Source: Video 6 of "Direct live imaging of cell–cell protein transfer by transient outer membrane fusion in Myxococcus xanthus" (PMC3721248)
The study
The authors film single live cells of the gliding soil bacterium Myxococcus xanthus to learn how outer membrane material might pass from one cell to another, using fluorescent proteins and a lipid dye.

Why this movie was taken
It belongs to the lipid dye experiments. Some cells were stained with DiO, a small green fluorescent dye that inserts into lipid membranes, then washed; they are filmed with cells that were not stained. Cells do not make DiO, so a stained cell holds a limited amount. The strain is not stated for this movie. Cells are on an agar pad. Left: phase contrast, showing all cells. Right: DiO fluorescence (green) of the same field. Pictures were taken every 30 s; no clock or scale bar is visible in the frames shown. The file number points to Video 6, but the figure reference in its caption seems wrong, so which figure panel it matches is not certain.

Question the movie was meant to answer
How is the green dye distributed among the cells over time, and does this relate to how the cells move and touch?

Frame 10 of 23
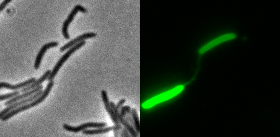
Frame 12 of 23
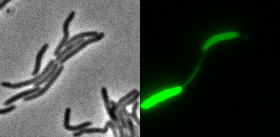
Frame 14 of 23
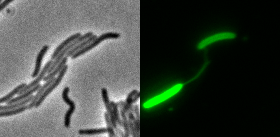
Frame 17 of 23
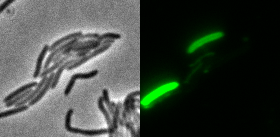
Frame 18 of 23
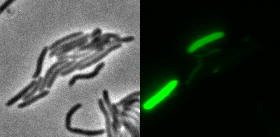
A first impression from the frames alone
The thread brightens in a step from the donor side, then opens into two strands. Seen: the donor-side half becomes two to three times brighter than the rest with a fairly sharp step. The same half later appears as two separate faint strands (frames 15 to 17). Inference: this half may be a bundle or a folded-back tube, with extra membrane drawn mainly from the donor. A single tube with freely diffusing dye should not hold a lasting step. It may instead be a tube caught by cells and doubled over, a local focus change, or fragments lying side by side.

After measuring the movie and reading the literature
A bacterial membrane thread brightens from one end
In one filmed event, a thin membrane thread between two gliding bacteria became roughly one and a half to two and a half times brighter over a growing stretch next to the dye-filled cell and later opened into two strands, which may mean that a second thread had come to lie beside the first.

Two tests needed for the strongest claim did not support it. The summed light of the two late strands does not match the earlier bright half, being too high in the best rows. And the end of the bright stretch moves in step with the suspected passing cell in only 2 of 4 intervals. What follows is one event in one movie.

Myxococcus cells share outer membrane, and thin tubes of it can be drawn out when joined cells part. Here a DiO-filled donor stays tethered to a recipient while other cells stream past. The first reader saw the donor-side half of the tether brighten in a step and later open into two strands.

The step is there. The thread is uniform in frame 8 (ratio 1.07). In frames 11-14 a donor-side plateau is 2.1-2.4 times the far side by fixed aperture, but only about 1.4-2.1 times when the width is left free, because the far piece is broader in frames 13-14. The plateau lengthens from about 9 to 32 pixels between frames 10 and 13. The far side stays at 60-80 units. The thread in Video 4 shows no comparable plateau in 11 of 11 frames, though its largest uneven split, about 1.4-fold, touches the low end of this range.

The splitting is weaker. Two strands are resolved in frame 16 only, with peak heights that sum to about the former one but broader profiles. They could flank a cell, or less likely be its edges.

I favour two tubes lying together (about 65%): the brightness is nearer two strands than the three a fold predicts, the end is sharp, and two strands follow. A fold of uneven calibre, a branch, a focus difference and a wider tube remain. That a passing cell drew the second tube is untested; a pole lies 2-6 pixels from the step in 5 of 5 frames, but poles are common in a pack and no chance level was computed. A faintly stained cell appears nearby, of unknown history.

The paper describes one tube and plots only whole-cell brightness (Figure 4D-E). Its own EM shows two tubes leaving one pole together, and the nearest other paper that I opened, PMC8455137, reports multiple and branched tubes in this species. The structure is known; what is left as new is a single live time course of what may be its formation. A fast z-stack with the passing cells in another colour would decide between a second tube, a fold and focus.

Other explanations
1. Folded-back tube (about 15%). For: cells buckle the thread in frames 13-17. Against: a Z-fold or added hairpin predicts three strands and 3-fold, while frames 10-14 give 1.4-2.4. Frame 15 (3.08) fits it. Possible if calibre varies.
2. Branched tube zipping and unzipping (10-15%, not separable from the best explanation here). Branches are known by cryo-ET.
3. Focus or motion difference along the thread (about 10%). For: the far piece is broader in frames 13-14, and cells crowd there. Against: width-free fits still give 1.4-2.1; the step travels over frames 10-13; widths differ little in frames 11-12. No z-stack exists.
4. One wider or dye-richer tube (about 5-10%). For: the donor is the source. Against: a dye step lasting frames 11-14 is hard to hold in a continuous tube, and FRAP shows dye moving in tubes. A wider tube is not excluded by intensity alone.
5. Frame 16 strands are the edges of a faintly stained cell, or strands beside a cell pushed between (about 10% for edges). For: spacing is about one cell width by eye. Against: the other faint cell looks like a solid band. This removes the splitting, not the step.

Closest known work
PMC8455137 (opened at passages) is nearest: cryo-tomography of M. xanthus with multiple outer-membrane tubes, some bifurcating into branches of uniform diameter. Same: more than one tube or branch per cell. Left as new: one live time course in which a thread brightens stepwise from the donor end and later shows two strands; the link to a second tube is inferred.
PMC3721248 (source, opened): live DiO tubes and EM of paired tubes; no intensity along the tube.
PMC12045341 (opened at passages): fluid outer membrane, exchange by diffusion; nothing on tube doubling in those passages.
PMC4158809 (abstract only): vesicle chains link neighbouring cells. Remis et al. 2014 and Wei et al. 2014, cited in a check, were not found and not tested.

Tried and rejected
Conservation of integrated intensity at splitting: came out against or undecided. An earlier statement of mine that both halves are equally sharp and that Gaussian fits give the same ratio was wrong and is withdrawn. Step-pole co-movement: 2 of 4 intervals. Frame 9 step fit and frame 17 single-Gaussian fits are not usable. The debris spot as a brightness reference is contaminated in frames 10-13 and from 20 on. Not run: chance level for pole proximity, and the history of the faintly stained cell.

